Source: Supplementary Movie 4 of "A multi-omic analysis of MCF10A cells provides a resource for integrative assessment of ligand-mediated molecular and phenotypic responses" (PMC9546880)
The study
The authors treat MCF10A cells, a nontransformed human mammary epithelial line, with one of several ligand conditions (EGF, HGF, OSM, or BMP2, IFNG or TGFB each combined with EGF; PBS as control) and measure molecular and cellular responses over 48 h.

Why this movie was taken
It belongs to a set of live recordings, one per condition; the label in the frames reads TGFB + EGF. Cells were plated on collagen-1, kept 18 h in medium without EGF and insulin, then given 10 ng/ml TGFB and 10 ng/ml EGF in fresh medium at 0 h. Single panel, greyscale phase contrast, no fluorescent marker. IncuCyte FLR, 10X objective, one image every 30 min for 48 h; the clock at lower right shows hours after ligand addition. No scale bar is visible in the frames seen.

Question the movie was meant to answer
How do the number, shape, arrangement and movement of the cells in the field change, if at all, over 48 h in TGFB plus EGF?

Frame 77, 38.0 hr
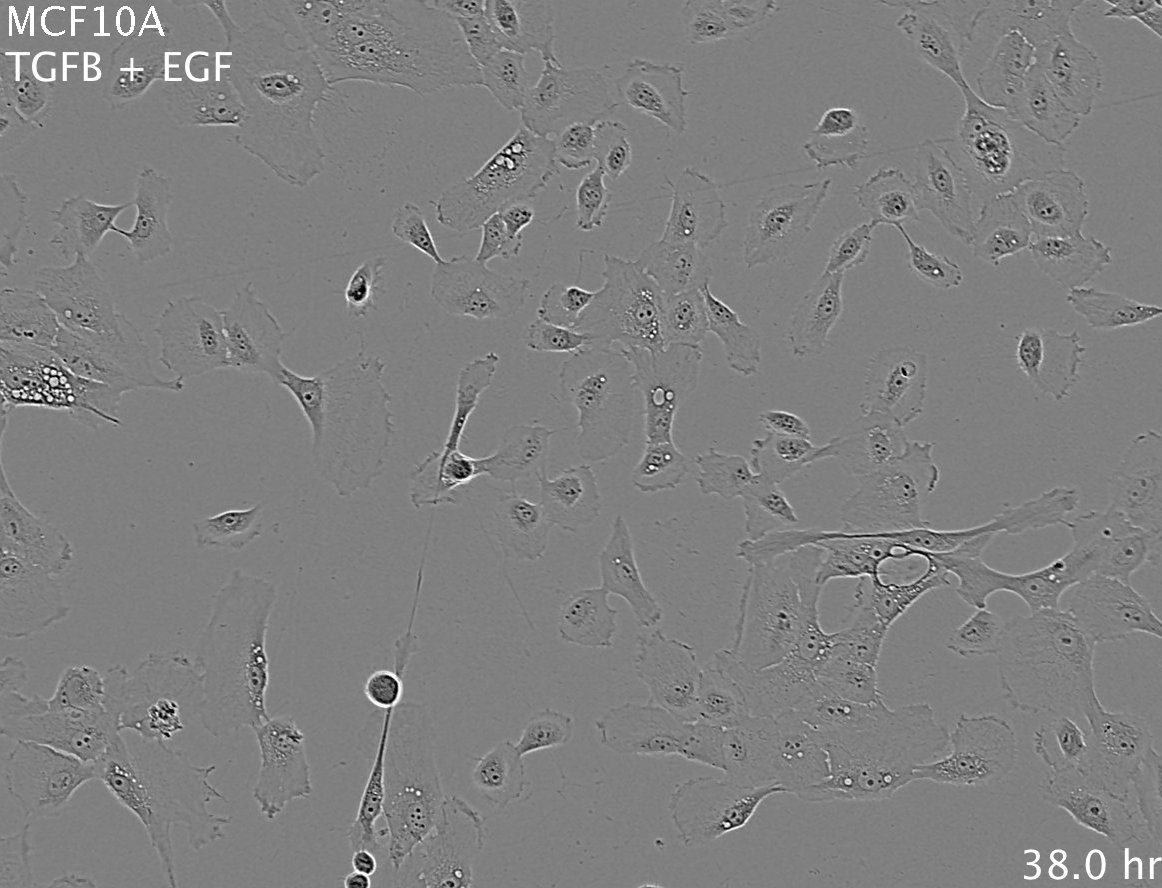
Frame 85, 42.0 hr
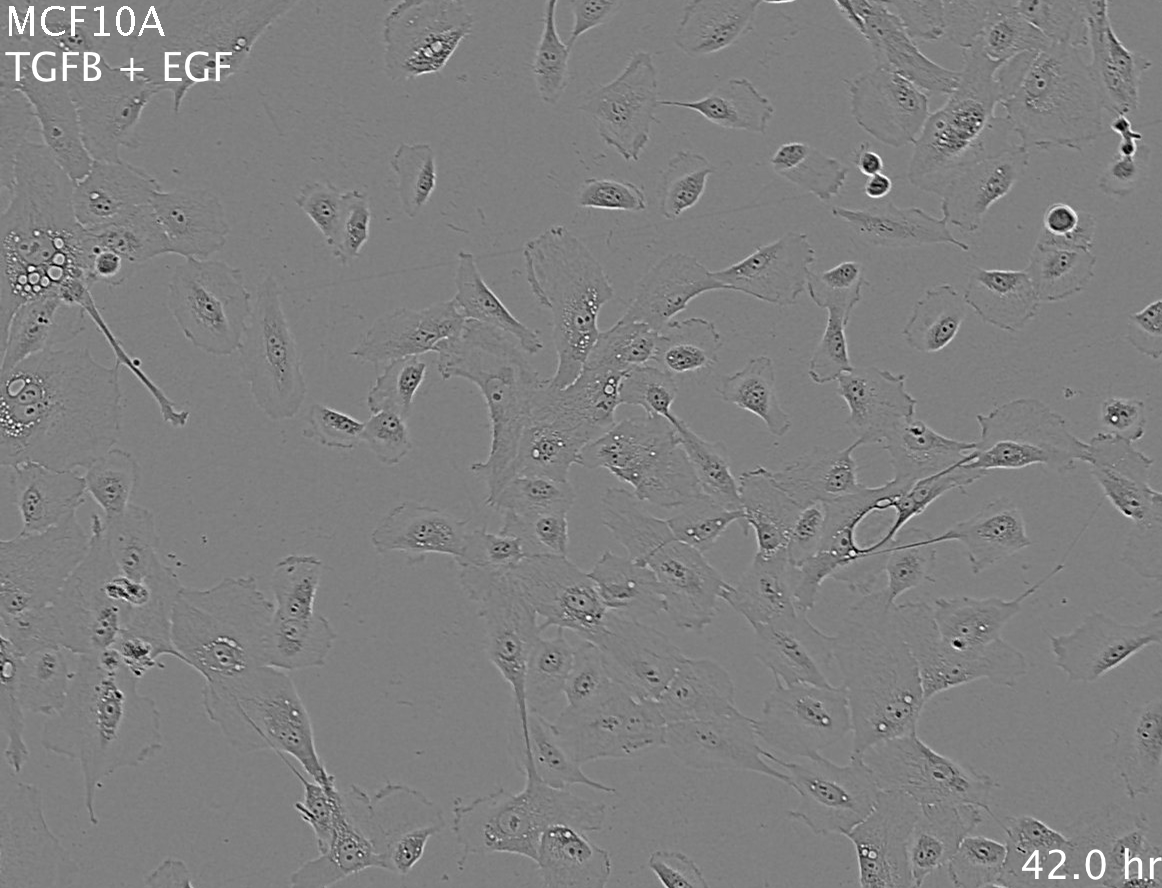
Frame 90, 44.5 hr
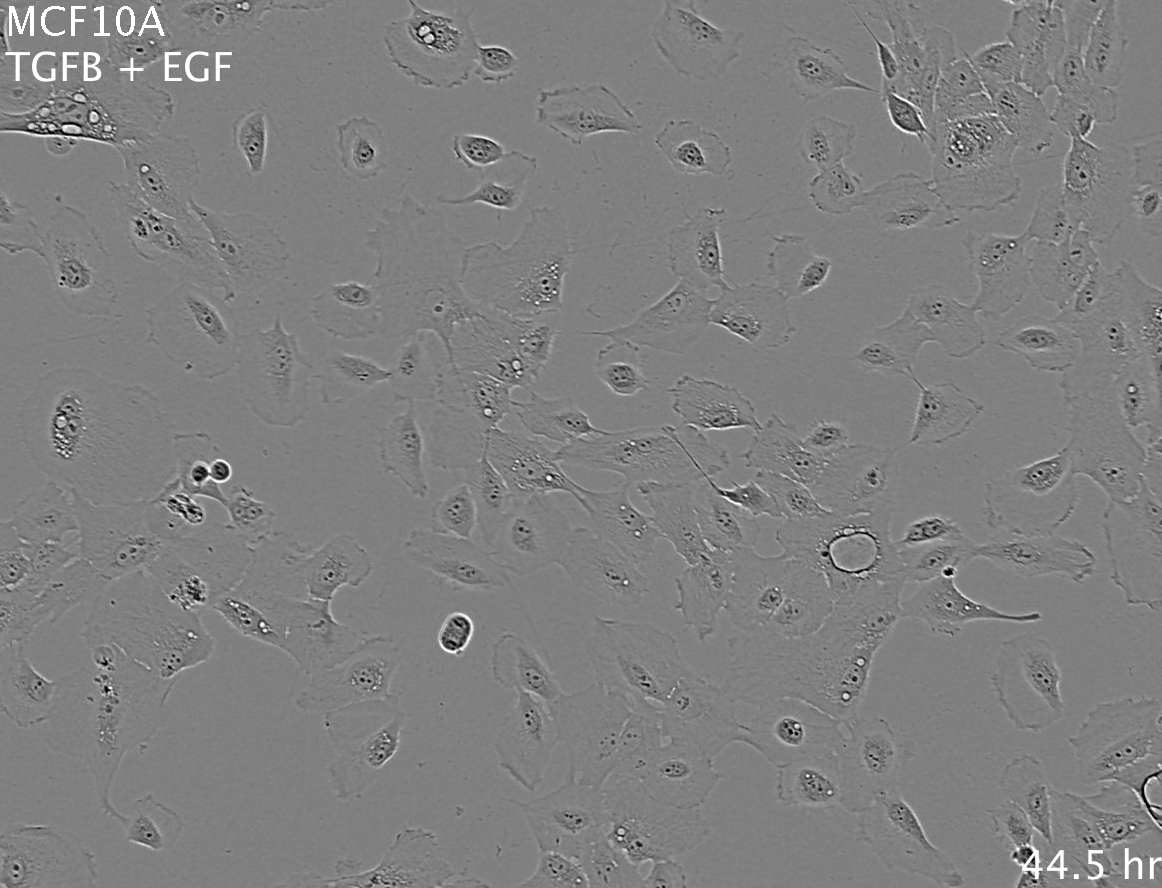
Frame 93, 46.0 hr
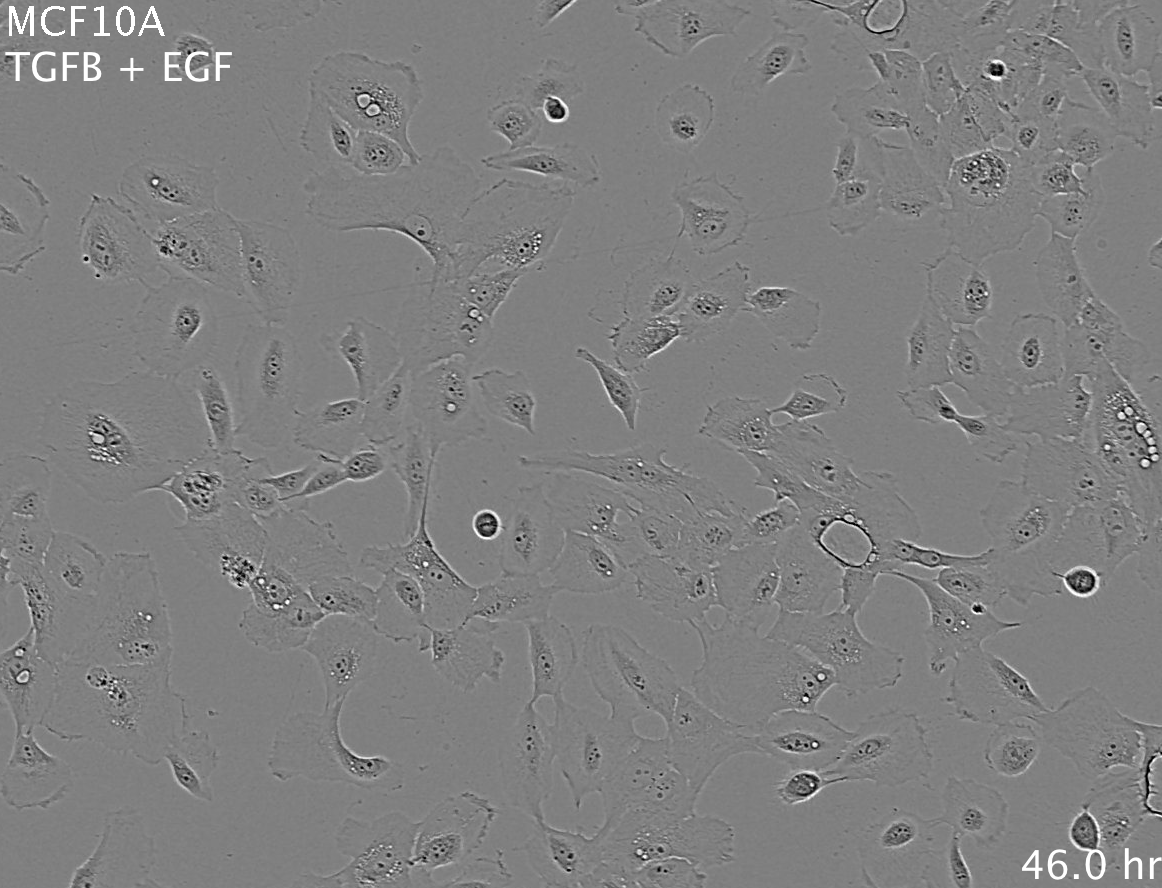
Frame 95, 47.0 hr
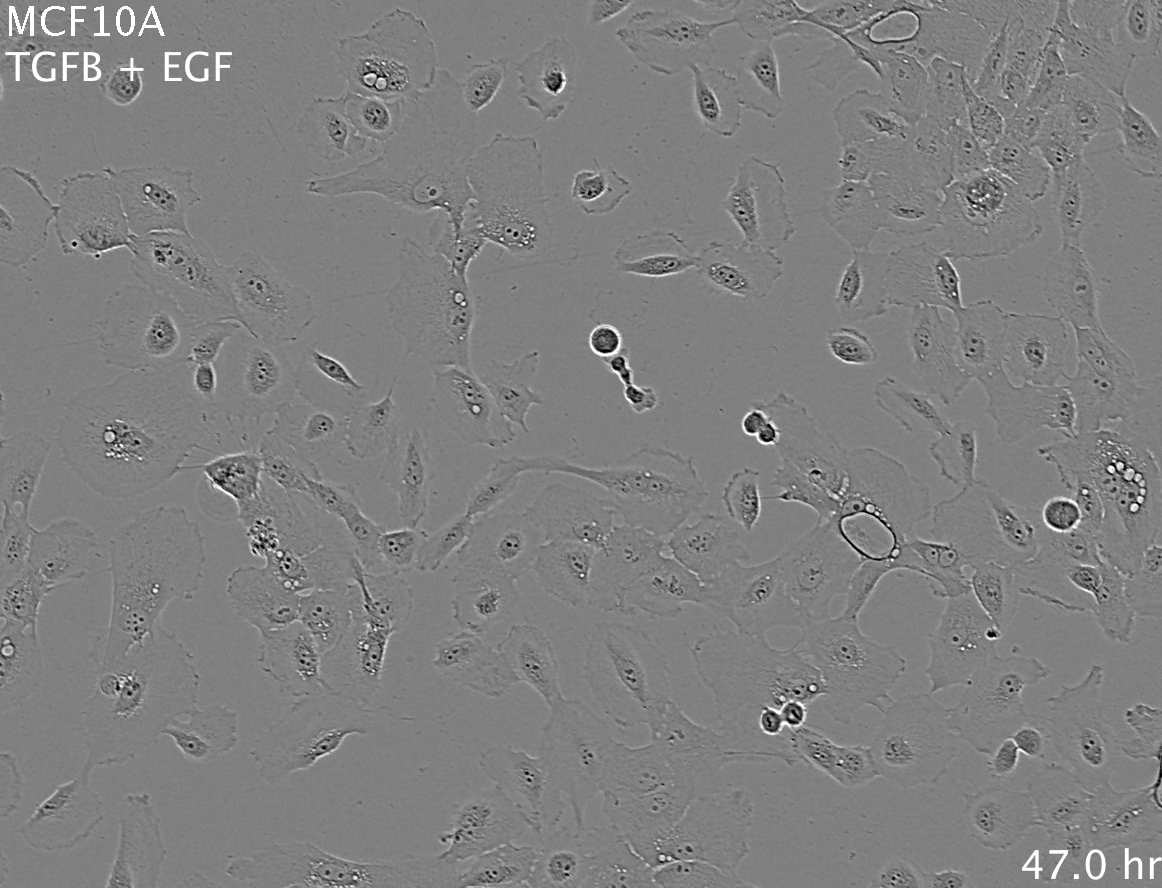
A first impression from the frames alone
Possible cleavage failure yields one large cell that rounds into an outsized sphere 11 h later. Seen: the vacuolated cell is a sphere at 36.5 h, an uneven doublet at 37 h and one granular mass from 37.5-38 h. It then stays one very broad cell. At 46.5 h its centre darkens and draws in, at 47 h it is flat again, and at 48 h it is a sphere clearly larger than other round cells nearby. Inference: the furrow regressed, giving a tetraploid or binucleate cell that may be entering mitosis again soon after, preceded by an aborted contraction. Large vacuoles could physically obstruct the furrow, and TGFB-linked cytokinesis failure is another possibility. Detachment of a dying cell would also give a large sphere.

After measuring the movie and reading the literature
A dividing giant cell seems to re-merge
In one TGFB plus EGF movie, one large breast cell that seems already to have had two nuclei pinched in two, came back together as one mass beside a neighbour's nucleus, and 11 hours later balled up into an outsized sphere, but without membrane or DNA labels the images cannot show whether the cells truly joined.

This is one cell in one movie, and two key points cannot be tested: whether the cells joined (no membrane or nuclear label), and whether the last sphere was mitotic (the recording ends there).

What is seen is clear. A flat vacuolated cell rounds at 36.5 h, is an uneven doublet at 37 h and a granular mass by 37.5-38 h. It spreads, contracts at 46.5 h, relaxes, and is a sphere at 48 h. Of 24 round-cell runs checked by eye in this movie, 12 gave two distinguishable cells within 1.5 h; this is the only clear doublet that became one mass, 1 of 13 readable divisions. The other 11 runs were not readable as divisions.

The final sphere has a 19.0 px inner radius, fitted by hand; 210 automatic detections reached at most 15.5. Its volume is about twice that of the same cell at 36.5 h and three times that of the larger daughter, with wide error. One daughter alone is thus unlikely to have made it.

Three details change the reading. The cell seems to have had two abutting nuclei before it divided, so failed cleavage did not create the giant. Two lobes remain visible for hours, so prompt furrow regression is not shown. A flat neighbour's nucleus comes to lie against the mass and stays 17-30 px from its centre, moving round it, until the last flat frames.

I favour failed separation of the daughters (about 40%), with overlap (30%) and merger with the neighbour (25%) open. Against merger, an EGF event that looked alike later showed borders. For the last sphere, 9 of 11 large-sphere runs in this movie divided, but all were smaller, and in EGF 4 of 14 runs, probably one cell, stayed round without dividing.

No cause is shown. An equally large sphere, 19.0 px, arises from a vacuolated cell in EGF without TGFB, so TGFB is not needed for outsized cells. Vacuole obstruction was not tested.

None of the paper's seven figures shows it, and its text mentions multinucleated cells only as exclusions. The nearest paper opened reports TGFB-induced furrow regression in hepatocytes; mitotic entry into adherent neighbours is known in Cdc42-depleted and cancer cells. What remains new is a single MCF10A case, a lead for reporters and longer recording.

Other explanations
(a) Overlap only, about 30%: daughters lie on or under the neighbour and one or more round at 48 h. For: in EGF f81-92 the same look resolved into bordered cells. Against: lasts far longer here; one daughter alone does not explain the volume unless it swells.
(b) Daughters and neighbour combine, by fusion or entry (cell-in-cell), about 25%. For: third nucleus stays with the mass 8-10 h. Against: no membrane marker; no entotic vacuole or crescent nucleus seen; overlap in EGF looked alike.
(c) Last sphere dying or detaching, about 40% for that step, compatible with any of these. For: repeated pre-rounding contraction; persistent non-dividing sphere in EGF. Against: smooth outline.
(d) Tracking or stage artefact, under 5%.

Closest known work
Nearest, opened by keyword: PMC5125678, TGFbeta1 makes cultured hepatocytes fail cytokinesis by furrow regression, by video. Same: TGFB, a doublet becoming one cell. Differs: mononucleate hepatocytes, defined Src/RhoA mechanism.
Opened by keyword: PMC5505699, mitotic cells or both daughters enter adherent neighbours in Cdc42-depleted 16HBE and in cancer lines. Same: daughters joining a flat neighbour. Differs: perturbed or cancer cells, membrane labels.
Search openings only: PMC4891019, cytokinesis regression then multipolar mitosis after chrysotile; PMC5355243, binucleate cells dividing again after asbestos.
Left as new: one unlabelled MCF10A case, already binucleate, with a neighbour's nucleus in the mass.

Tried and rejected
First ring segmentation missed spheres touching other cells; replaced by radial-profile fits. An earlier call for large-sphere statistics returned no output and was rerun. Texture beneath the f97 sphere was measured to find a left-behind lamella: 11.3 against 5.4-7.7 before, but other patches ranged 8-36, so it is uninformative. Nuclei in the mass could not be counted after f76. EGF gallery was meant as a division-rate control, but most of its 14 runs could not be followed in the crowded field, so no rate is compared. Three searches found no direct mammary match.

